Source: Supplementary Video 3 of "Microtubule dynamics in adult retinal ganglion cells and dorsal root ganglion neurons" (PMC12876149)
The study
The authors culture neurons from adult female Sprague-Dawley rats, retinal ganglion cells (RGCs, central nervous system) and dorsal root ganglion neurons (peripheral), and film microtubule growth while the cells regrow neurites in the dish.

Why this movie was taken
Cultured RGCs were sorted by shape into cells with no neurites, short neurites or a long neurite. This is one with short neurites, 4 days after electroporation with EB3-GFP, on poly-lysine and laminin. EB3-GFP binds the growing plus ends of microtubules, which can appear as moving bright spots ("comets"). Single grey channel, one panel, spinning disk confocal, 100x objective. The methods give one frame every 3 s for 3 min, but the file has 81 frames, so its exact timing is unsure. No clock or scale bar is visible in the frames shown.

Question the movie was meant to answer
Do EB3 comets move in the neurites of this cell, and if so in which direction relative to the cell body?

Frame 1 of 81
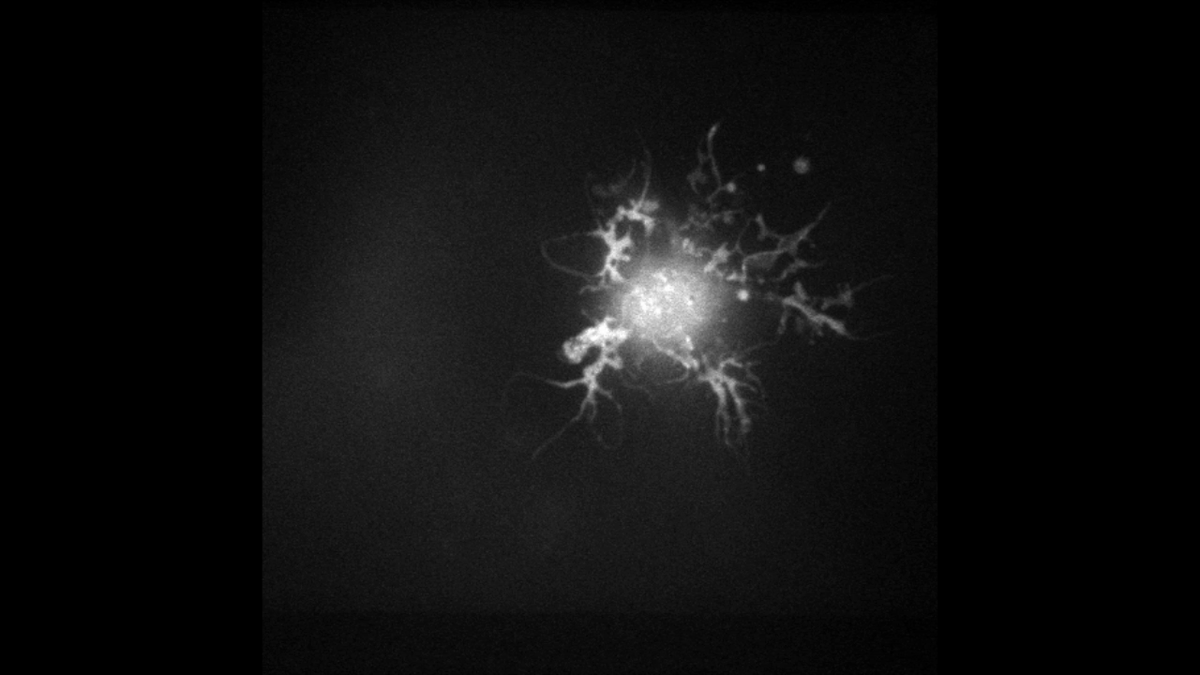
This adult retinal ganglion cell is rebuilding processes in the dish after losing its original axon and dendrites during isolation, and so far it has managed only short ones. Several stubby, irregular neurites spread around the cell body, ending in branched tufts and thin, tapering or looping extensions that are probably filopodia or retraction fibres. None stands out as a single long axon, so the cell has not visibly polarised.

Inside such neurites, microtubules provide the structural core and the tracks for motor-driven transport. EB3 recognises the newly added tubulin at a growing plus end and falls off as that lattice matures, so EB3-GFP marks growth as a moving comet. In other mammalian neurons, axonal comets run almost entirely away from the soma, whereas dendrites carry them both ways; comet direction here would therefore report microtubule polarity, and their number how much growth is under way.

At this moment EB3-GFP fills the soma and the thicker neurites, much of it probably unbound protein, with the soma hazy because it is thick. Brighter patches in the soma and neurite swellings could be plus ends, clustered protein or simply thicker cytoplasm. Only displacement in later frames can identify comets; the rounded bodies nearby may be blebs or cell fragments.

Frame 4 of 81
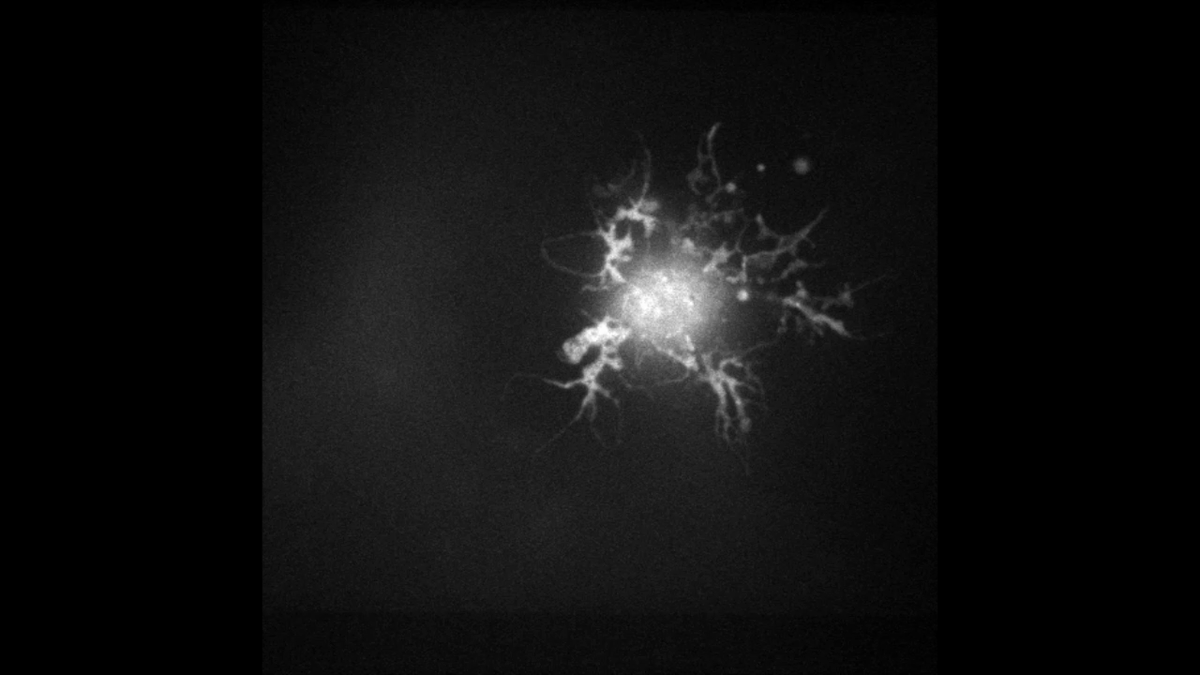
The neuron keeps its short-neurite architecture over these three frame steps, with only small flexing of its thinnest extensions. The thick trunks and tufts hold their shape and place, and the fine strand beneath the soma, the long arc and the hanging loop beyond the neurite under the broad lobe all stay present with little change in signal, so none is retracting on this timescale. The rounded bodies nearby stay put, so the field is not drifting. Small bending movements suit filopodia driven by actin turnover, or loosely attached fibres swaying in the medium.

No EB3 spot can yet be followed step by step along a trunk. Bright patches in the swellings stay where they were, which fits thick cytoplasm or clustered protein better than growing plus ends. The small bright points in the soma change from frame to frame without a traceable path. Microtubule growth is therefore neither shown nor excluded: a high level of unbound EB3-GFP could hide weak comets.

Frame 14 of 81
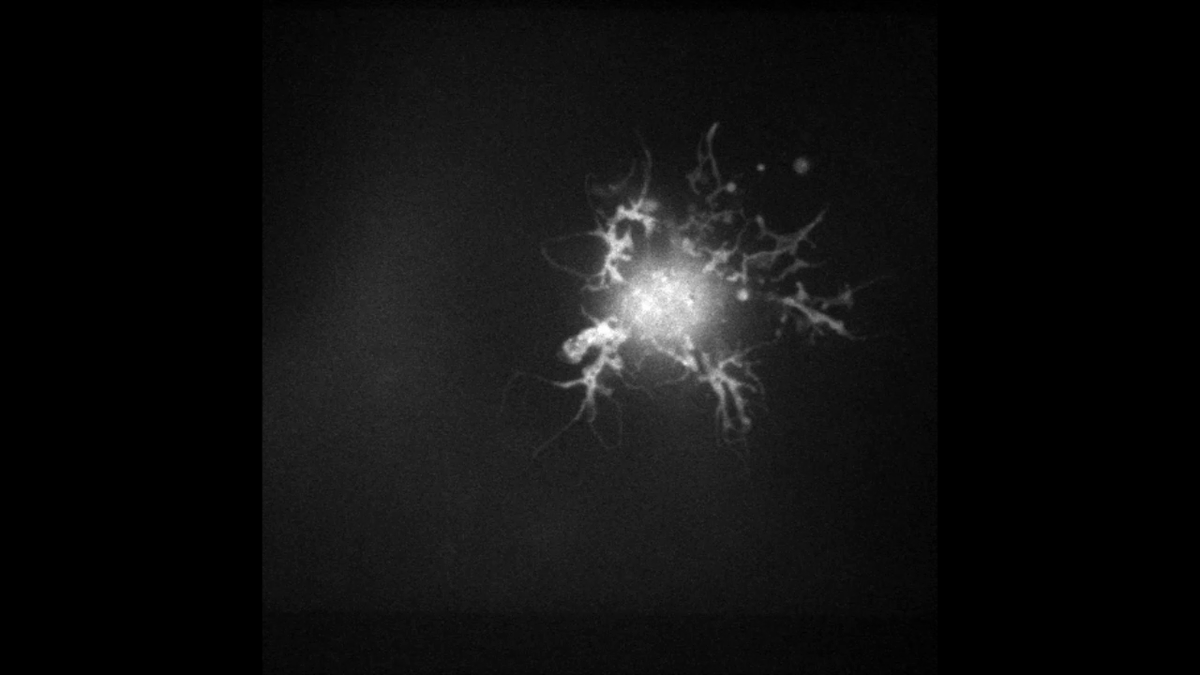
The neuron holds its thick neurites in place while its finest processes work actively. A thin spike at the junction of soma and broad lobe, present from the start, gains signal and thickens, probably as cytoplasm fills a filopodium or as it settles into focus. On the opposite side of the soma, faint EB3-GFP swellings on the finest fibres beyond the lower tuft shift toward the cell. No main branch lengthens, so the cell is not advancing one process.

Within that tuft, a compact EB3 spot brightens in one branch, dims and brightens again at almost the same place. A growing plus end should change position, so this looks more like a stationary cluster, a brief local binding event or a focus change. In a neurite on the far side of the soma, another spot creeps outward by only about a twentieth of a soma diameter and then stops. It is the closest thing here to a plus end growing away from the soma, but the run is too short to separate from a shifting swelling.

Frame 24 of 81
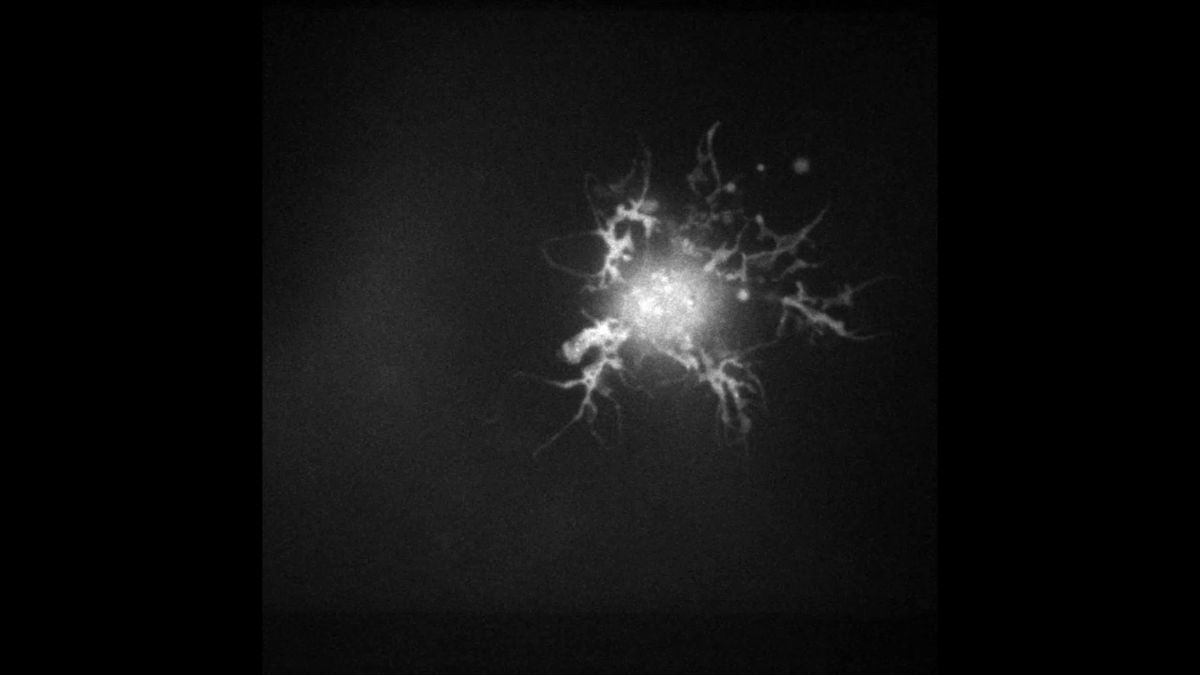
The neuron keeps remodelling its thinnest processes without extending any neurite. The long fine arc and the hanging loop beyond the neurite under the broad lobe stay continuous, though the outermost arc is barely above the background, so neither is retracting. A short fibre beside the loop carries a brighter patch toward the trunk, and similar patches move inward on a fibre of the lower tuft. This movement from tip to base is what actin retrograde flow would produce in filopodia, although actin is not labelled here. Between two neurites on the opposite side, a row of beads changes shape at the end of a persistent thread, perhaps as cytoplasm redistributes along it.

A compact bright point beside the neurite above the lobe stays in place as a small side bud rather than a comet, and another spot, at the base of the lower tuft, flares and dims with little movement. Neither makes a run along a trunk, so sustained microtubule growth in the main neurites is still not demonstrated.

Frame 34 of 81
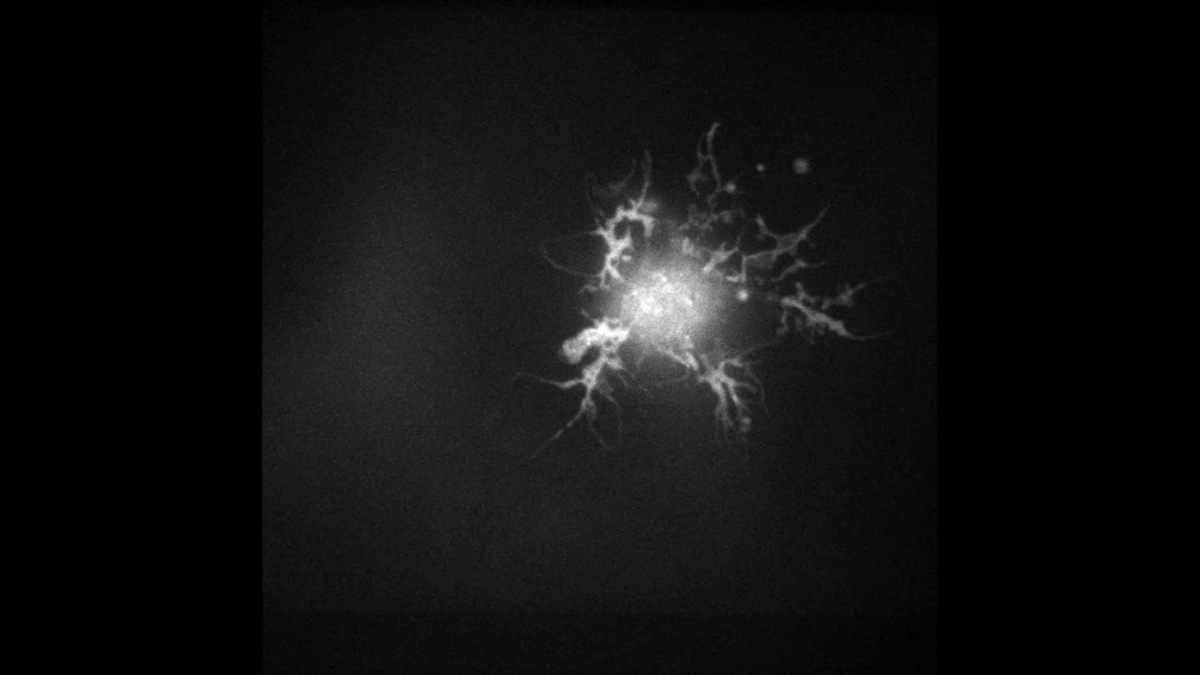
EB3-GFP now makes a clear directed movement, and it goes toward the soma. Along the thin, straight process that continues the neurite under the broad lobe, a bright swelling travels inward by about a fifth of a soma diameter during these ten frame steps, and a second one starts behind it, while the tip stays where it was. A fixed tip with material streaming inward is what a filopodium does when actin assembly at its end is balanced by retrograde flow, the 'treadmilling' state described in growth cones (PMC6225807). The swellings are then probably lumps of cytoplasm or protein carried along. A plus end growing from tip to base would also move this way, as it would on a minus-end-out microtubule, and one EB3 channel cannot exclude that.

The long arc bows slightly farther out and the nearby loop stays whole, so neither shows retraction. In the trunks, EB3 spots in the lower tuft and in the neurite on the far side of the soma brighten and dim with little travel.

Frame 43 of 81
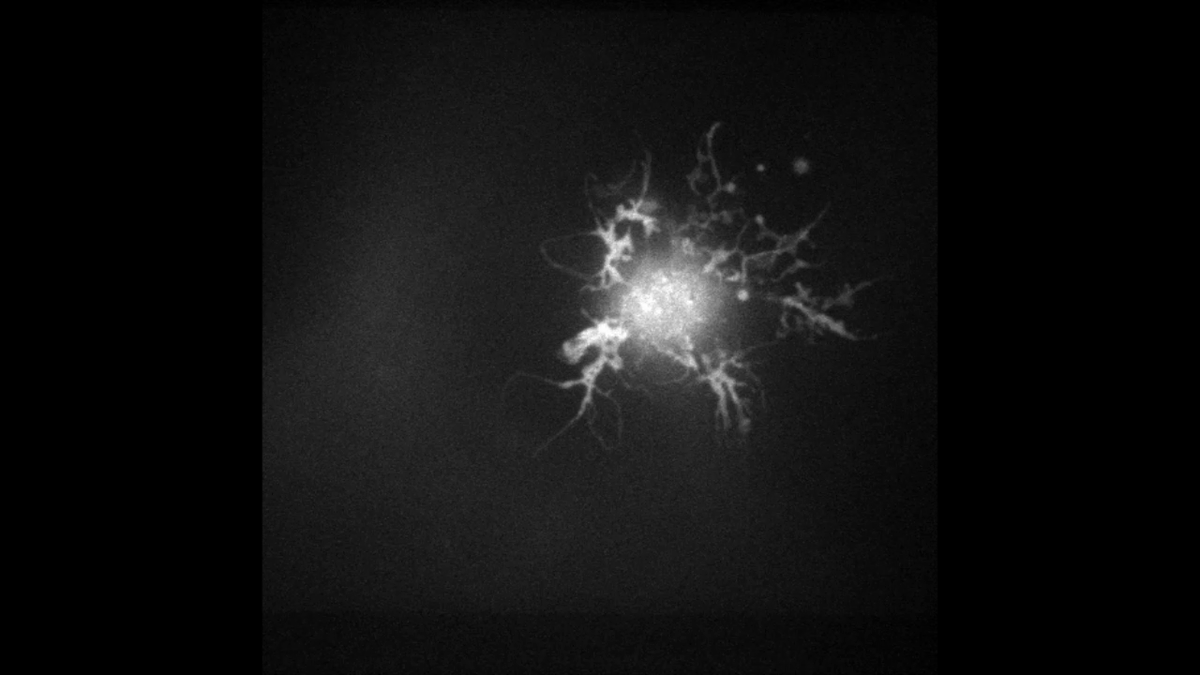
The inward stream along the straight process under the broad lobe continues: the first EB3-GFP swelling nears the thicker neurite at its base, slowing slightly, and the second follows along the same path, still with no shortening of the tip. Two swellings in succession fit a continuous retrograde flow better than a single chance event. A thin fibre rising from the neurite above the lobe also carries a brighter patch toward its base late in the interval, so the flow is not confined to one process. The arc and loop under the lobe remain present.

On the far side of the soma, one short neurite branch folds from a hook into a more compact, rounded end, perhaps cytoplasm gathering as the tip bends back.

EB3 points in the soma flicker, and a spot in the lower tuft lingers with no clear run. Growth along the trunks is therefore still not shown; stable trunks alone do not mean that their microtubules have stopped growing.

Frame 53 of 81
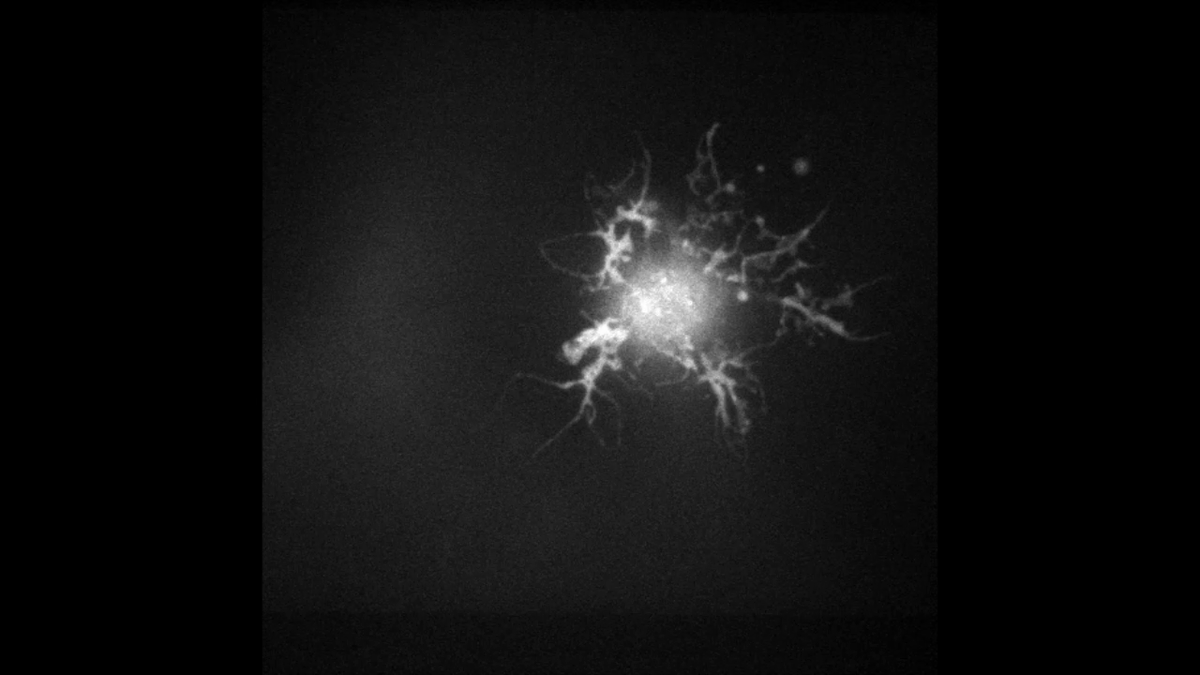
The neuron keeps passing material inward along its fine processes while its thick neurites hold their layout. The second swelling on the straight process under the broad lobe merges with the neurite at its base, and a third sets out near the tip late in the interval, moving faster than the earlier ones were moving near the base. Repeated departures from an unmoving tip suggest that the process is being renewed from its end rather than withdrawing.

Where that neurite divides, two thin strands continue to enclose the small eye-shaped gap that has been there since the start. It changes width only a little, as flexible strands would. The hanging loop below stays closed.

In the lower tuft, the rounded branch tip fluctuates between compact and loose forms, with a faint fibre beyond it throughout, so it is not steadily withdrawing. EB3 patches in the soma and trunks still flicker without making a followable run, so the only demonstrated traffic is toward the soma in the thin processes, where retrograde flow remains the likelier cause than microtubule growth.

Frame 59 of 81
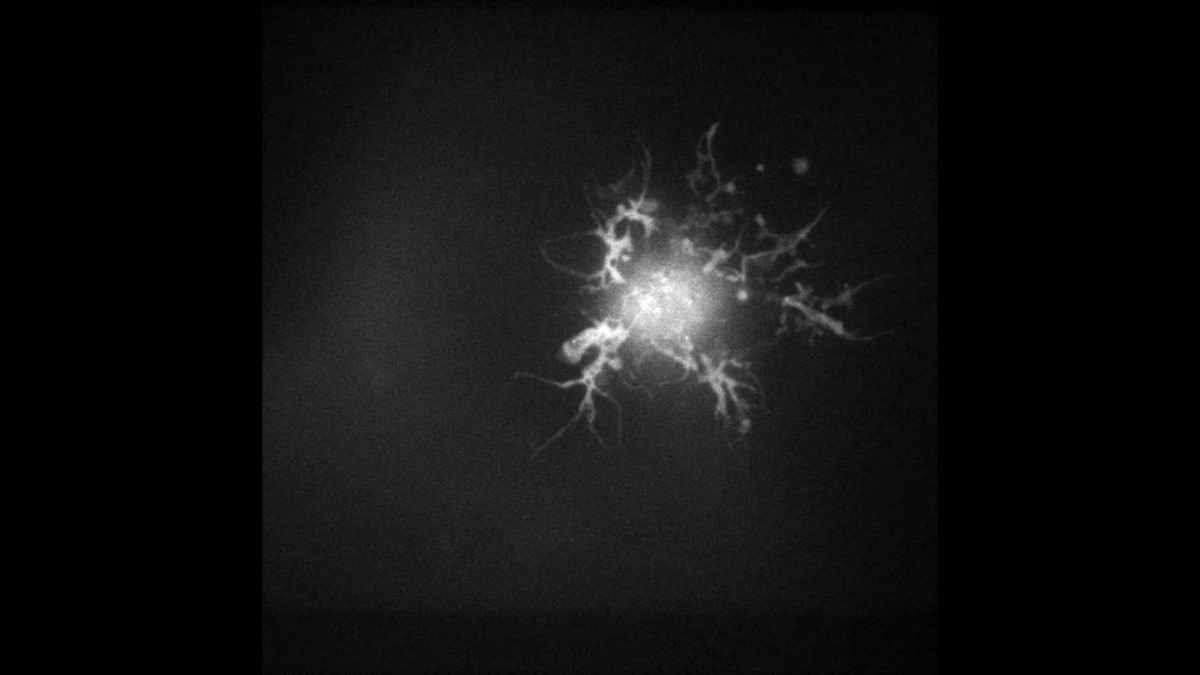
A swelling again moves steadily toward the soma along the straight process under the broad lobe, covering a little over a tenth of a soma diameter in six frame steps while the tip holds its position. Smaller patches also slide inward on fine fibres of the lower tuft. The cell's thin processes thus keep a common tip-to-base movement without adding or losing length.

The eye-shaped gap under the lobe narrows over several frames as its two strands come closer together, while the hanging loop beside it stays intact.

In the lower tuft, the tip of one branch gathers into a compact bead. Cytoplasm may be collecting there, but a fibre is still present beyond it, so lasting retraction is not shown.

EB3 patches in the soma and trunks change brightness without a followable run, so microtubule growth direction in the main neurites remains unresolved.

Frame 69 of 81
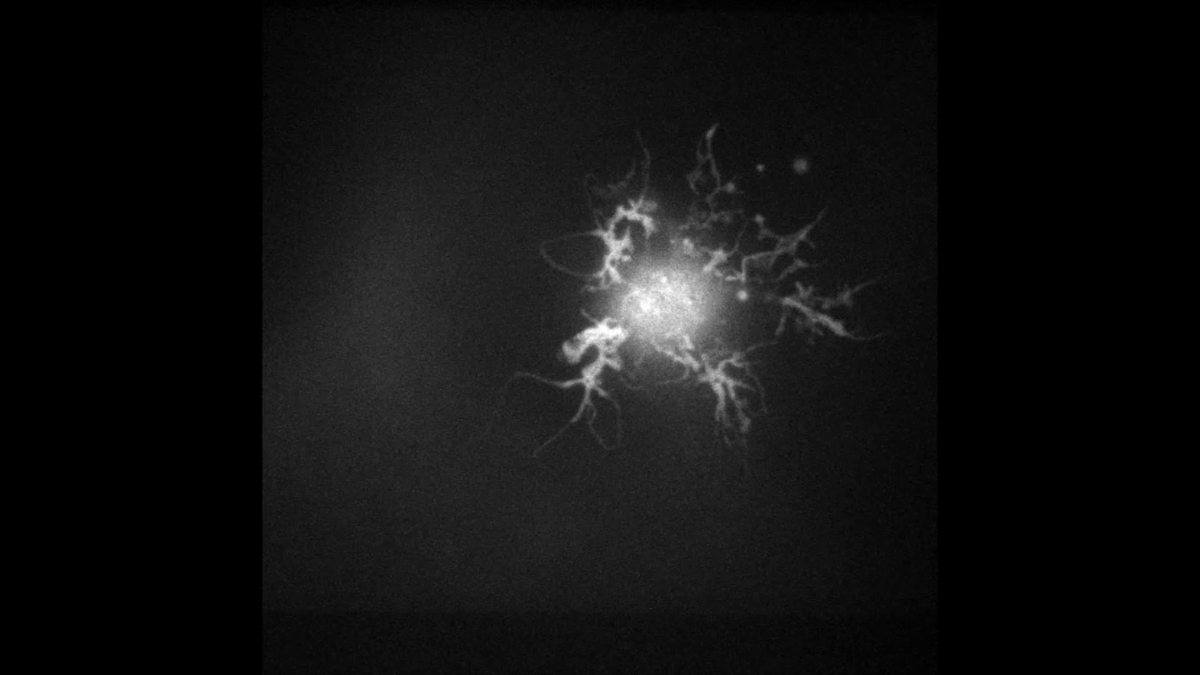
The swelling on the straight process under the broad lobe carries on toward the soma and slows as it approaches the thicker neurite, moving at about half its earlier speed. Slowing toward the base is expected if actin flow is retarded where the filopodium joins a firmer, better anchored neurite, or if the cargo piles into thicker cytoplasm. A steadily growing plus end would not need to slow there, though it could.

Nearby, the two strands bow apart and widen the eye-shaped gap that had narrowed. That repetition fits flexible strands poorly anchored along their length better than branching or new outgrowth.

In the lower tuft, the compact bead at one branch tip loosens into a longer, irregular end. Such reversible rounding weakens the case for lasting retraction; cytoplasm is probably moving in and out of the tip, although focus may add to the effect. The thread between this tuft and the neighbouring neurite and the arc beneath the soma both persist.

EB3 points in the soma vary in place, and none can be followed along a trunk.

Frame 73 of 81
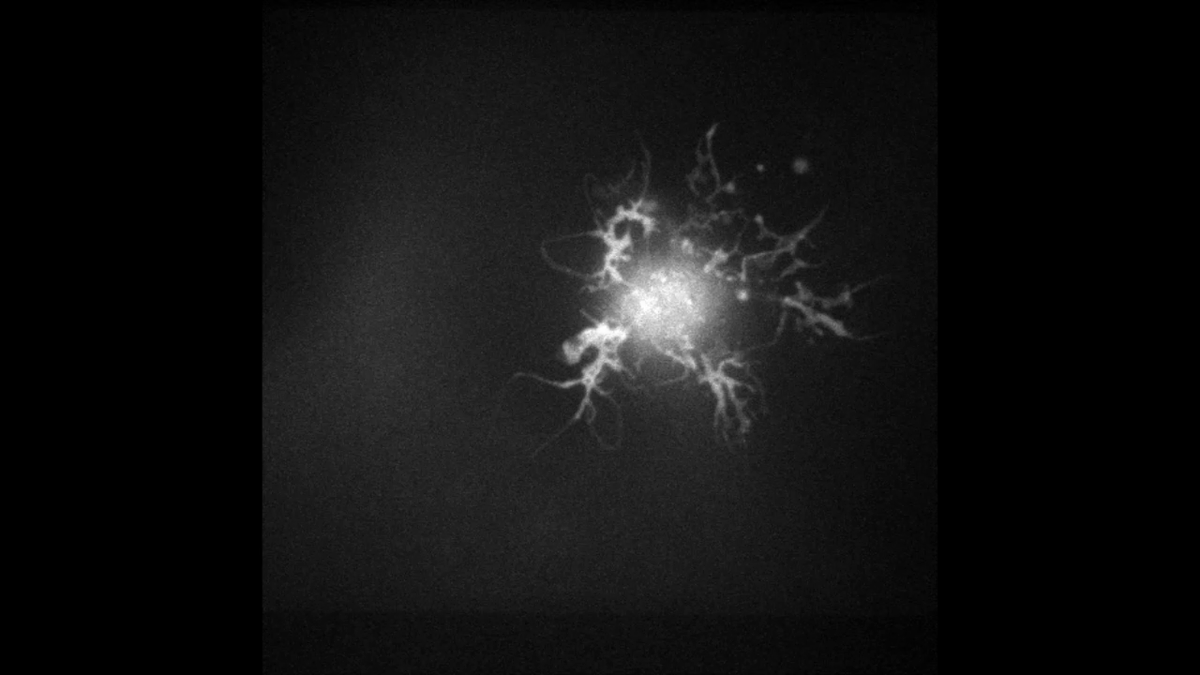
The swelling that has moved down the straight process under the broad lobe reaches the thicker neurite and brightens at the junction, as if inward-moving material is delivered there and slows. The process itself does not shorten, so delivery to its base is not withdrawal.

The other fine strands show no real change over these four frame steps: the thread between the lower tuft and the neighbouring neurite stays continuous, the fibre beyond the tuft's tip remains, and the small gap under the lobe stays open.

The compact bright point beside the neurite above the lobe persists without travelling. It behaves like a small swelling or side bud rather than a growing plus end. With no followable run in any trunk, the direction of microtubule growth in the main neurites remains unresolved.

